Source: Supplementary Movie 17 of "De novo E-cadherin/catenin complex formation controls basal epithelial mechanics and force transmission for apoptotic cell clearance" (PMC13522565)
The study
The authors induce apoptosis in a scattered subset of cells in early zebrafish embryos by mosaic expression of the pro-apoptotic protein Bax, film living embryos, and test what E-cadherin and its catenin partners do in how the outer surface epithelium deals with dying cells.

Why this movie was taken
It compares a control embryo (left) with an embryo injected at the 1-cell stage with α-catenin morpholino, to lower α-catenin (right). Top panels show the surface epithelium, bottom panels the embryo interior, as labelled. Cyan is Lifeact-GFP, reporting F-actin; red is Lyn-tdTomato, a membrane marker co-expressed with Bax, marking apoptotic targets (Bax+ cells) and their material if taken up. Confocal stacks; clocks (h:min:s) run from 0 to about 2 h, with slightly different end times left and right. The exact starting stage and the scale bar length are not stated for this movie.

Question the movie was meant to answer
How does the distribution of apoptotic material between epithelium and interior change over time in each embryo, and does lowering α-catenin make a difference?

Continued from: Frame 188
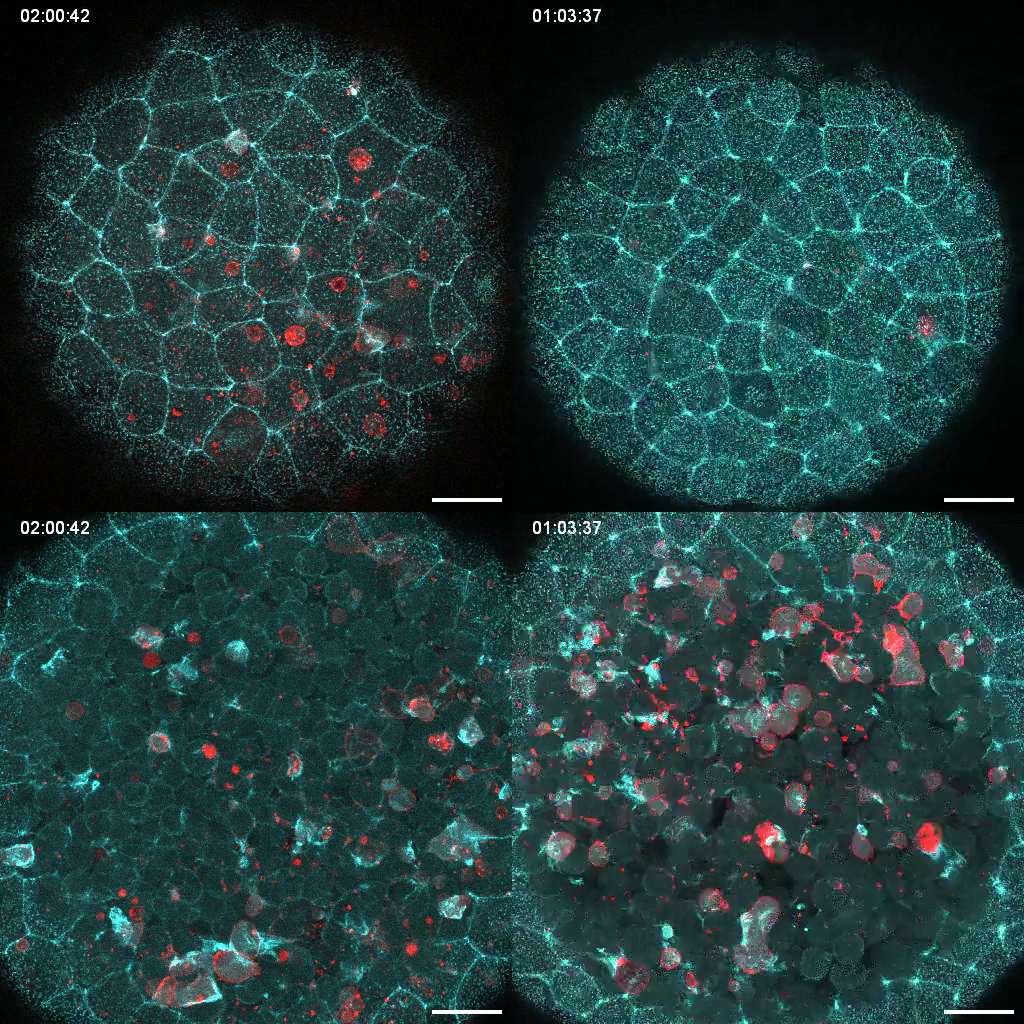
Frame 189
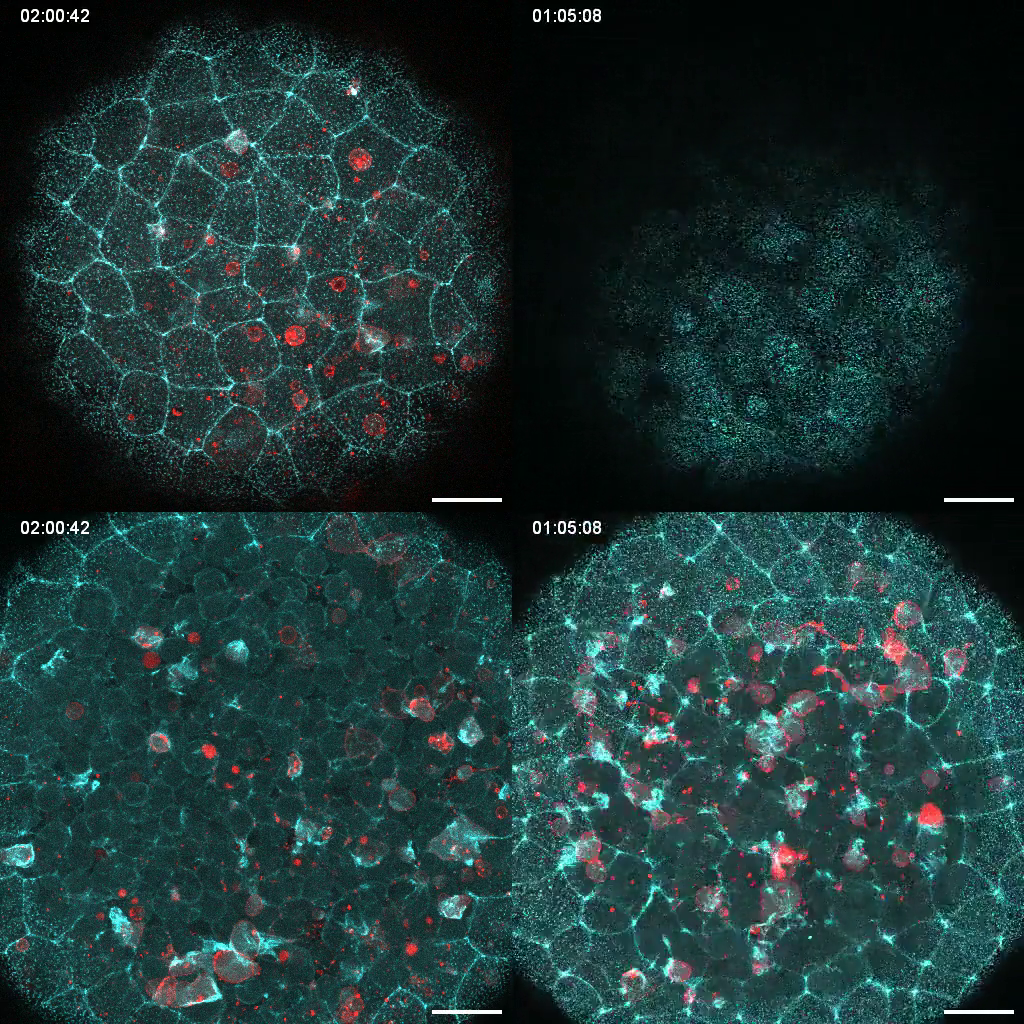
The morphant's epithelium has not collapsed. The whole embryo has probably shifted in depth within 90 seconds, so both panels now sample shallower levels. The surface panel catches only Lifeact puncta from the outermost, apical part of the cells, while the epithelial borders and bright vertices that vanished there now run widely across the interior panel. Loss of the new surface spot therefore says nothing about whether its target was released, and the smaller number of Bax+ bodies in the interior panel is not evidence of clearance.

The shallower view is still informative. Many Bax+ bodies lie at the same level as epithelial outlines, and dense F-actin abuts several of them, including the two dense masses followed earlier. This strengthens the idea that surface cells supply much of this actin and that targets reach them. Some bodies could even be inside epithelial cells, so the near-empty surface panel may have understated uptake at deeper levels of the epithelium.

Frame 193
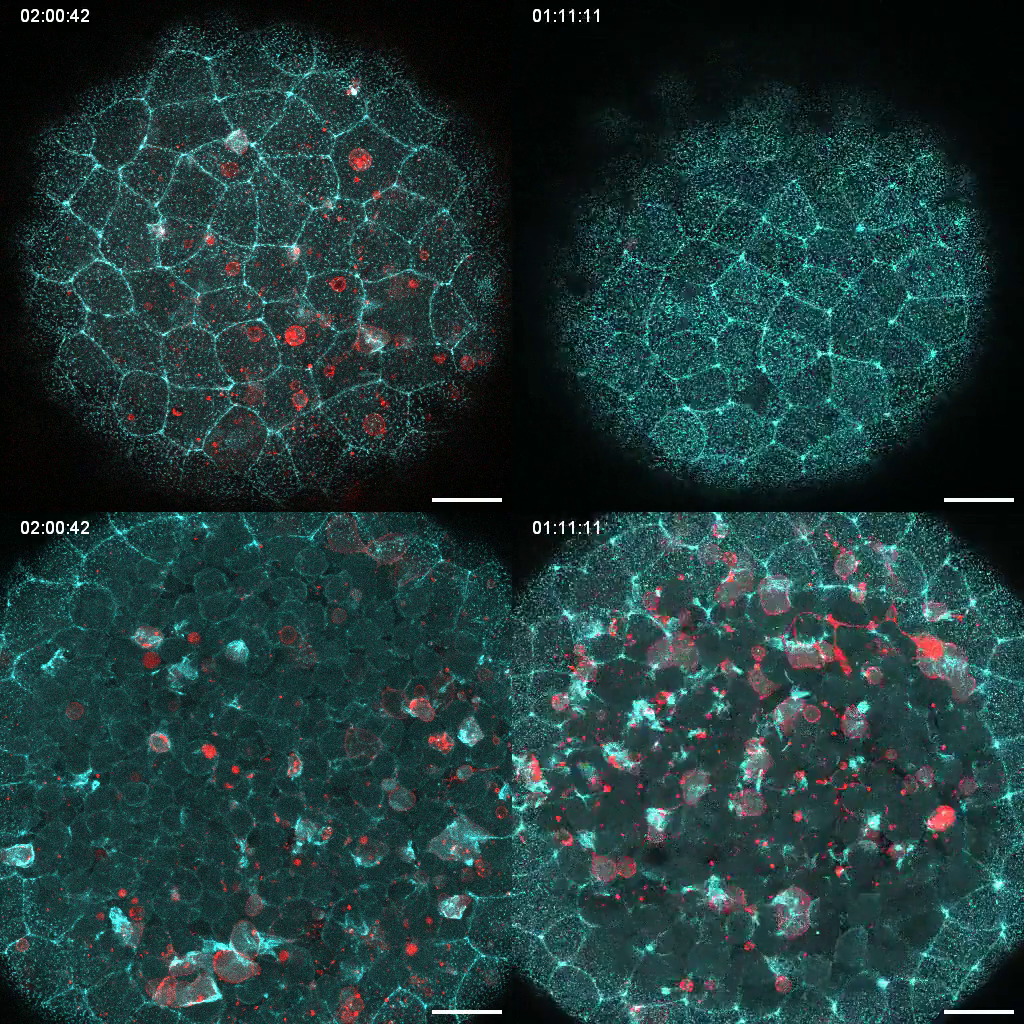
The morphant's epithelium has been intact throughout, and it still carries almost no apoptotic material now that it can be assessed again. As the embryo drifts back in depth after about 68 min, F-actin borders and bright vertices reappear, confirming that the earlier loss came from a depth shift. Only a tiny, faint Lyn-tdTomato trace lies within this layer, although a shallow apical view could still miss phagosomes lower in the cells.

Beneath it, Bax+ bodies and fragments crowd the interior, many beside dense F-actin, so targets remain engaged but not visibly cleared. The dense body near the interior's margin, which appeared to be pushed earlier, keeps an F-actin cap on one side until about 69.5 min and has largely lost it by 71 min, yet stays in the interior. This fits engagement that ends without uptake, though the depth change could hide the cap. The other dense mass is no longer recognisable; it probably lies between the two sampled levels, so its fate is unknown.

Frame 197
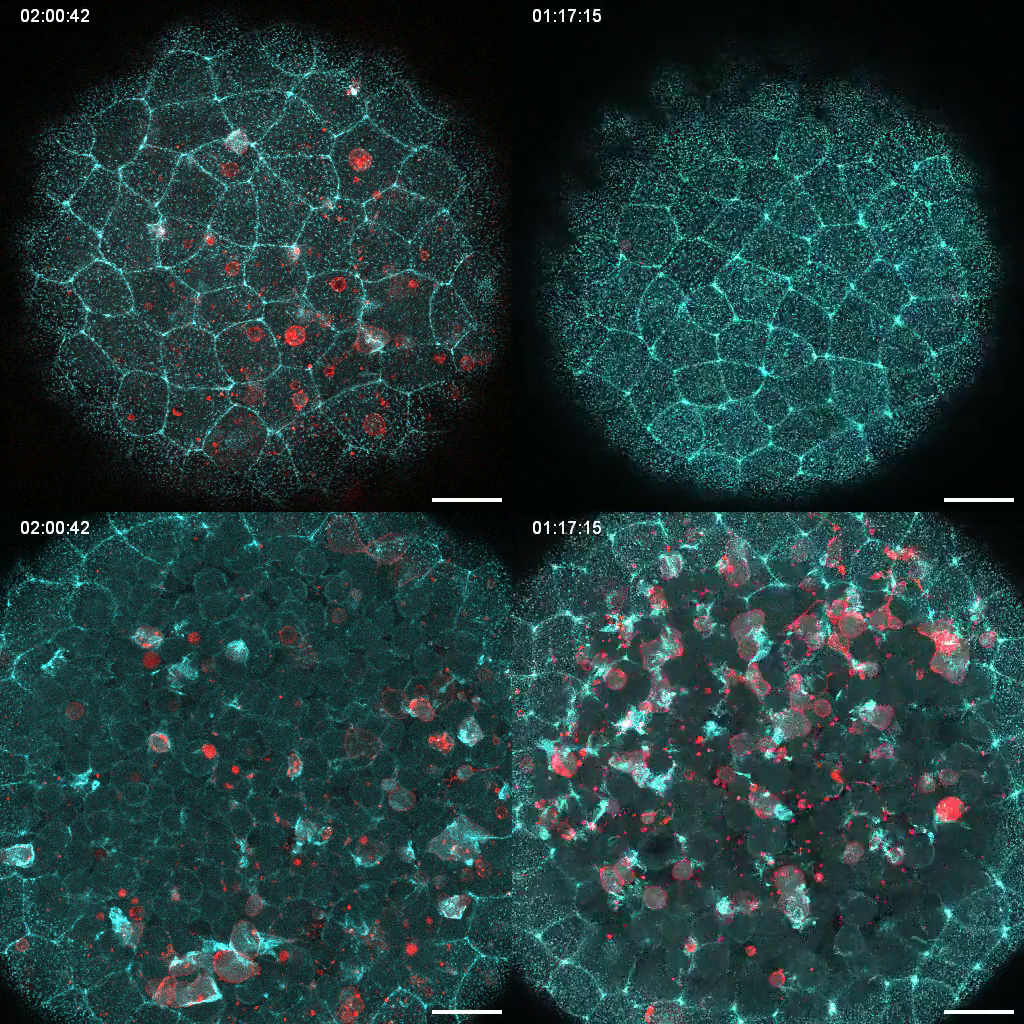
The α-catenin morphant keeps generating apoptotic debris and building actin against it, without visible transfer into the epithelium. Epithelial borders and vertices are now in view across most of the sheet, so this panel tests uptake better than the shallow view did. Even so, the cells hold only one faint Lyn-tdTomato trace, though phagosomes deeper in them could still be missed.

In the interior, F-actin patches change shape and partners every 90 seconds. The dense body near the margin, bare at 71 min, gains an F-actin-rich side at about 74 min that weakens by 77 min, while the body stays put. This adds to the evidence for repeated engagement that does not hold.

Lyn-tdTomato threads between the deep cells bend, shorten and rearrange, probably as membrane remnants are stretched by moving neighbours. The deep cells also look rounder and less tightly packed than the control's, perhaps because lowering α-catenin weakens their adhesion, although stage or depth could differ.

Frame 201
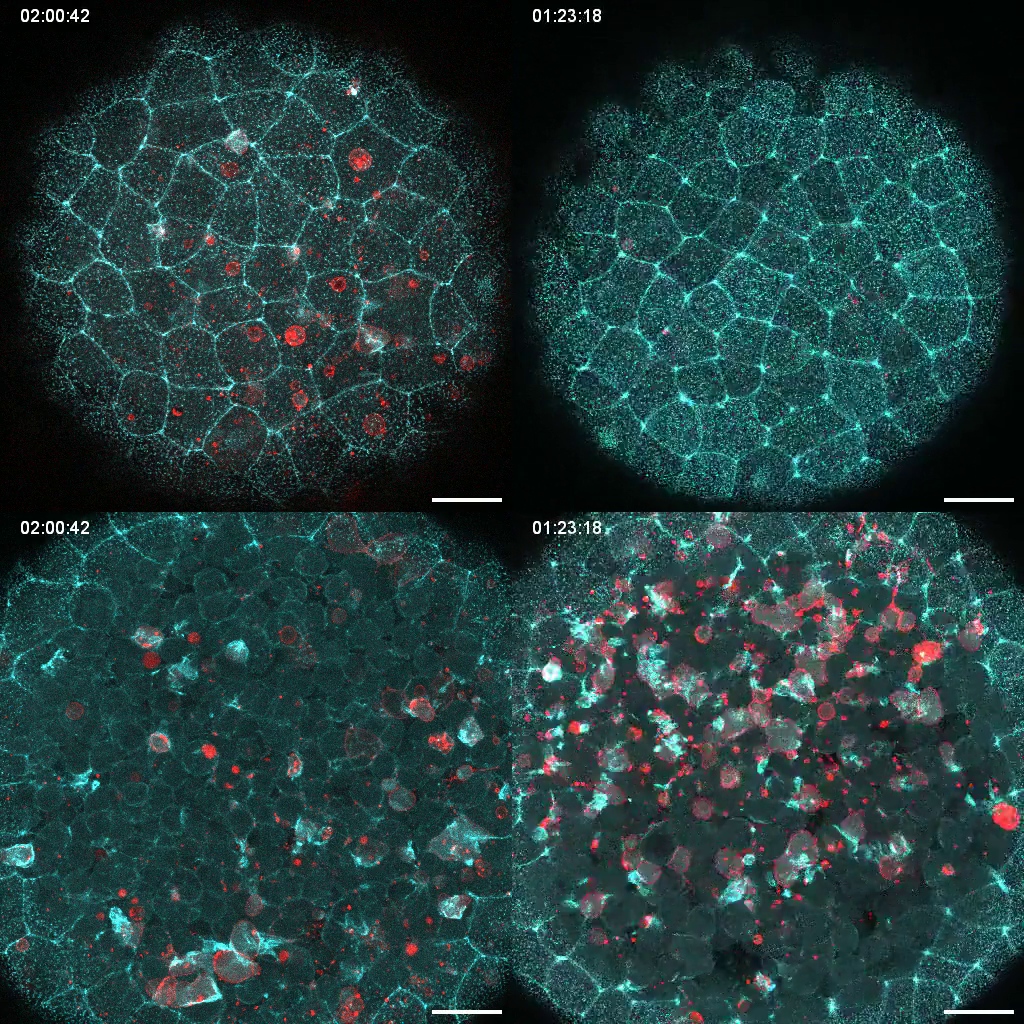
The α-catenin morphant can still move dying cells over long distances, even though its epithelium gains only a few faint Lyn-tdTomato specks. The dense body near the interior's margin, which earlier stayed put, travels about two body widths outward over six minutes, fastest between about 79 and 80 min, and ends level with epithelial outlines. The nearby epithelial vertex does not shift with it, so the movement is local. A dense F-actin fan lies against its trailing side at 80 min, as the fast step is completed, and is still there at 82 min. This fits a pushing arm, although crowding is not excluded and the film does not show which cell owns the actin. Without a clear surrounding F-actin shell, there is no sign yet that it has been engulfed.

A second dense Bax+ mass, streaked with F-actin at first, becomes compact and mostly bare, consistent with condensation or lost contact. At the opposite margin, a small, intensely F-actin-rich body appears by 82 min. It could be a closed cup, so occasional uptake remains possible, but it shows little Lyn-tdTomato. Abundant F-actin still surrounds many interior targets, so the bottleneck probably lies after contact.

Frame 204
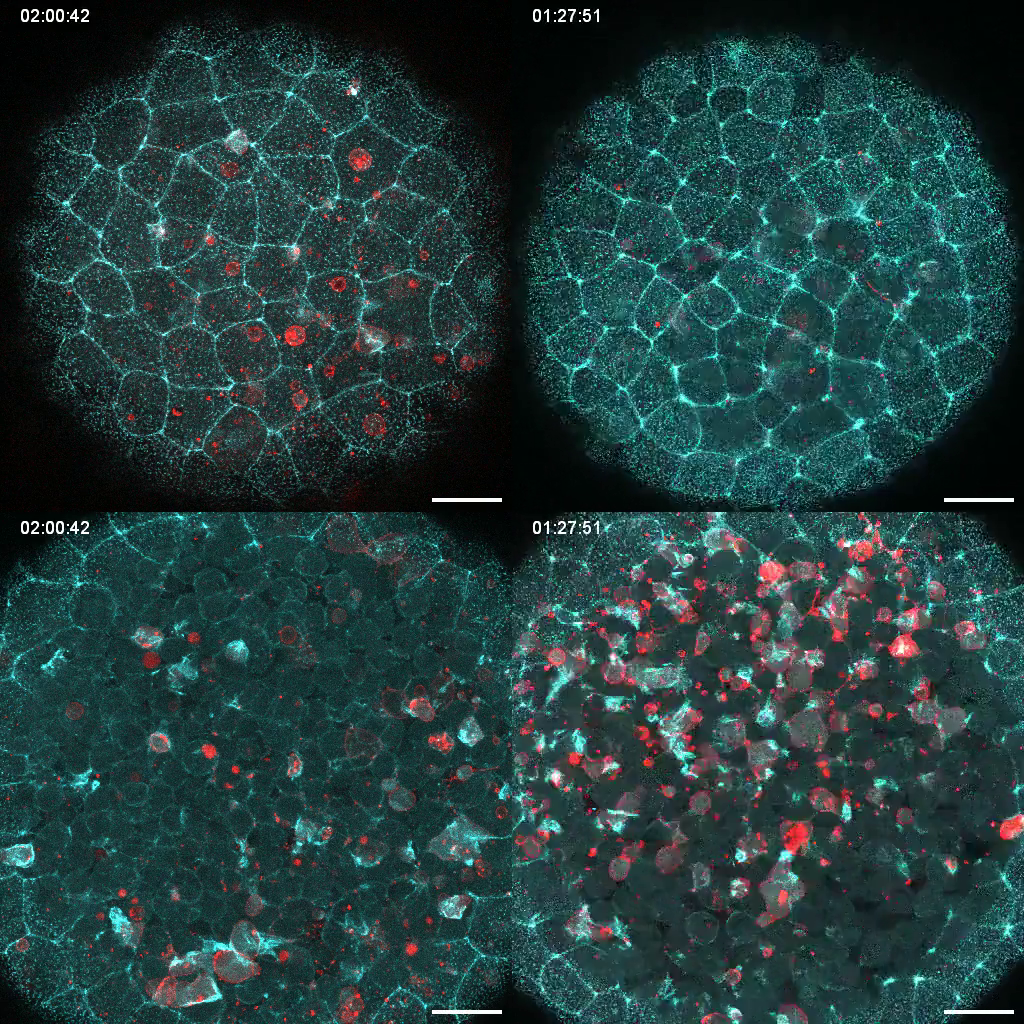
The α-catenin morphant's epithelium still takes up little visible apoptotic material, and this is now a stronger test. The surface panel cuts deeper into the central cells: apical Lifeact puncta give way to smooth cytoplasm and thick F-actin borders. Earlier notes warned that phagosomes might hide at this level, yet only small Lyn-tdTomato specks, a thin thread and faint haze appear, with none of the control's large rounded bodies. A small F-actin ring inside one outline has little Lyn-tdTomato, so it could be an empty or unfinished cup.

In the interior, the dense mass that had looked mostly bare regains F-actin from about 85 min, becomes angular by 86 min and has an F-actin-rich face by 88 min, another sign of engagement renewed without uptake. Two further dense Bax+ bodies appear between 85 and 86 min, probably by condensing or by moving in from another depth. The body that travelled outward goes slightly farther and is now partly outside the field, so its shape and any actin shell can no longer be judged.

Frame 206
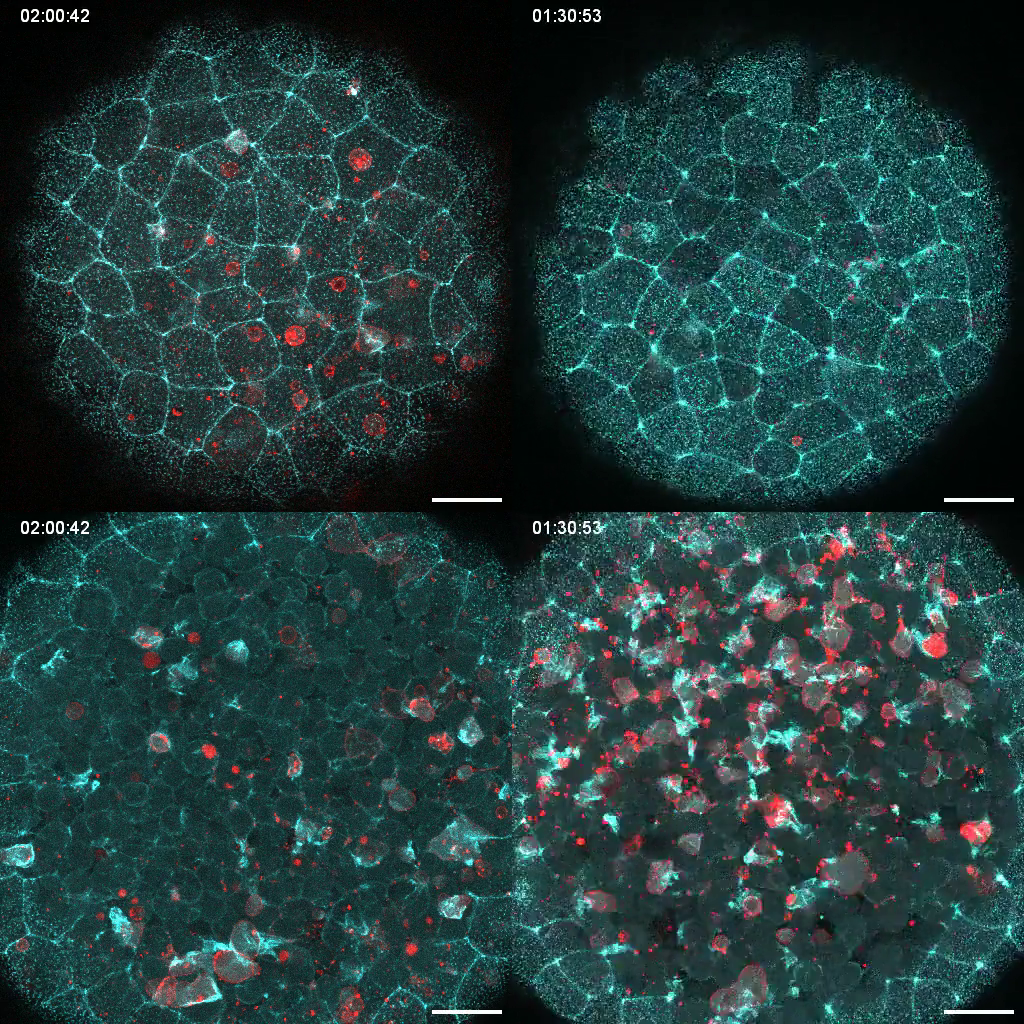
The α-catenin morphant's dying cells keep gaining and losing F-actin within about 90 seconds, while nearly all their material stays in the interior. The dense central Bax+ mass has F-actin on one face at about 89 min and streaks across its surface by 91 min. Another dense body above it is F-actin-rich at 89 min and then probably the compact, mostly bare one beside an actin patch. A large lobed Bax+ cell rounds up as the actin beside it becomes more separate, suggesting that contact loosens.

The body that travelled to the margin moves back inward by more than its own width, mostly by 89 min, when a fresh F-actin patch abuts it; the nearby epithelial vertex stays in place. Its earlier outward displacement was therefore not stable capture, and it may be passed or pushed back by surrounding cells.

The epithelium gains one small, rounded Lyn-tdTomato body within an outline, and an F-actin patch lies near a faint trace elsewhere. Occasional uptake thus remains possible, although the surface panel has returned to a shallower level and samples deep phagosomes less well.

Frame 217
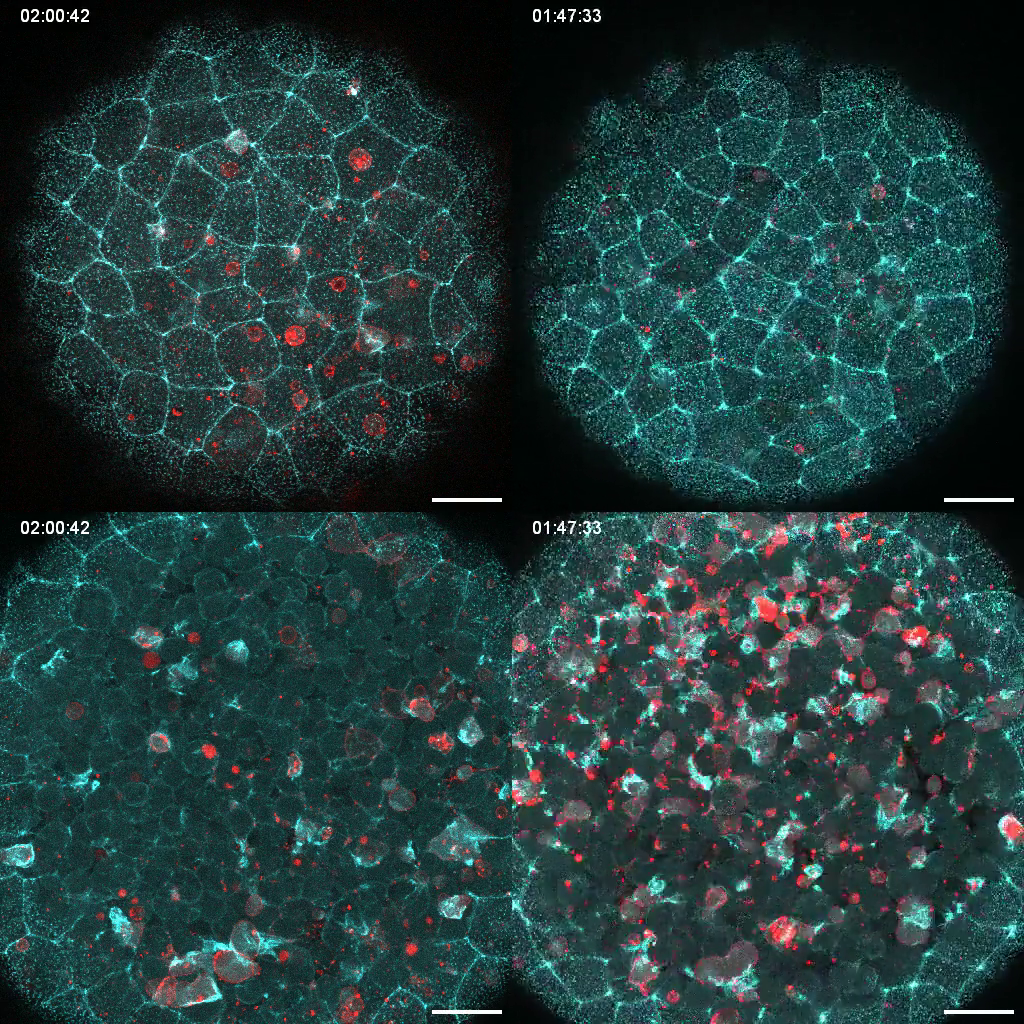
The α-catenin morphant's epithelium now shows its best evidence of some uptake, but it remains weak. The small rounded Lyn-tdTomato body seen within an outline at 91 min is probably the one still there at 107.5 min, as expected of a retained phagosome. By the end, a few more small bodies lie within other cells, one with a clear rim from about 104 min, and small specks have at least doubled. α-Catenin loss therefore seems to reduce or delay uptake rather than abolish it, though residual protein could explain this.

In the interior, the dense central Bax+ mass travels about four body widths toward the margin, mostly between about 93 and 104 min. F-actin beside it changes from frame to frame, and strands lie on its trailing side at 97 and 103–104.5 min. The body already near the margin moves outward again and ends with F-actin along one side. Trailing actin fits pushing by arms, although tissue movement could contribute.

A large, smooth Bax+ cell gains F-actin along one side at about 97–98 min. Fragments also spread farther between deep cells, so death still outpaces clearance.

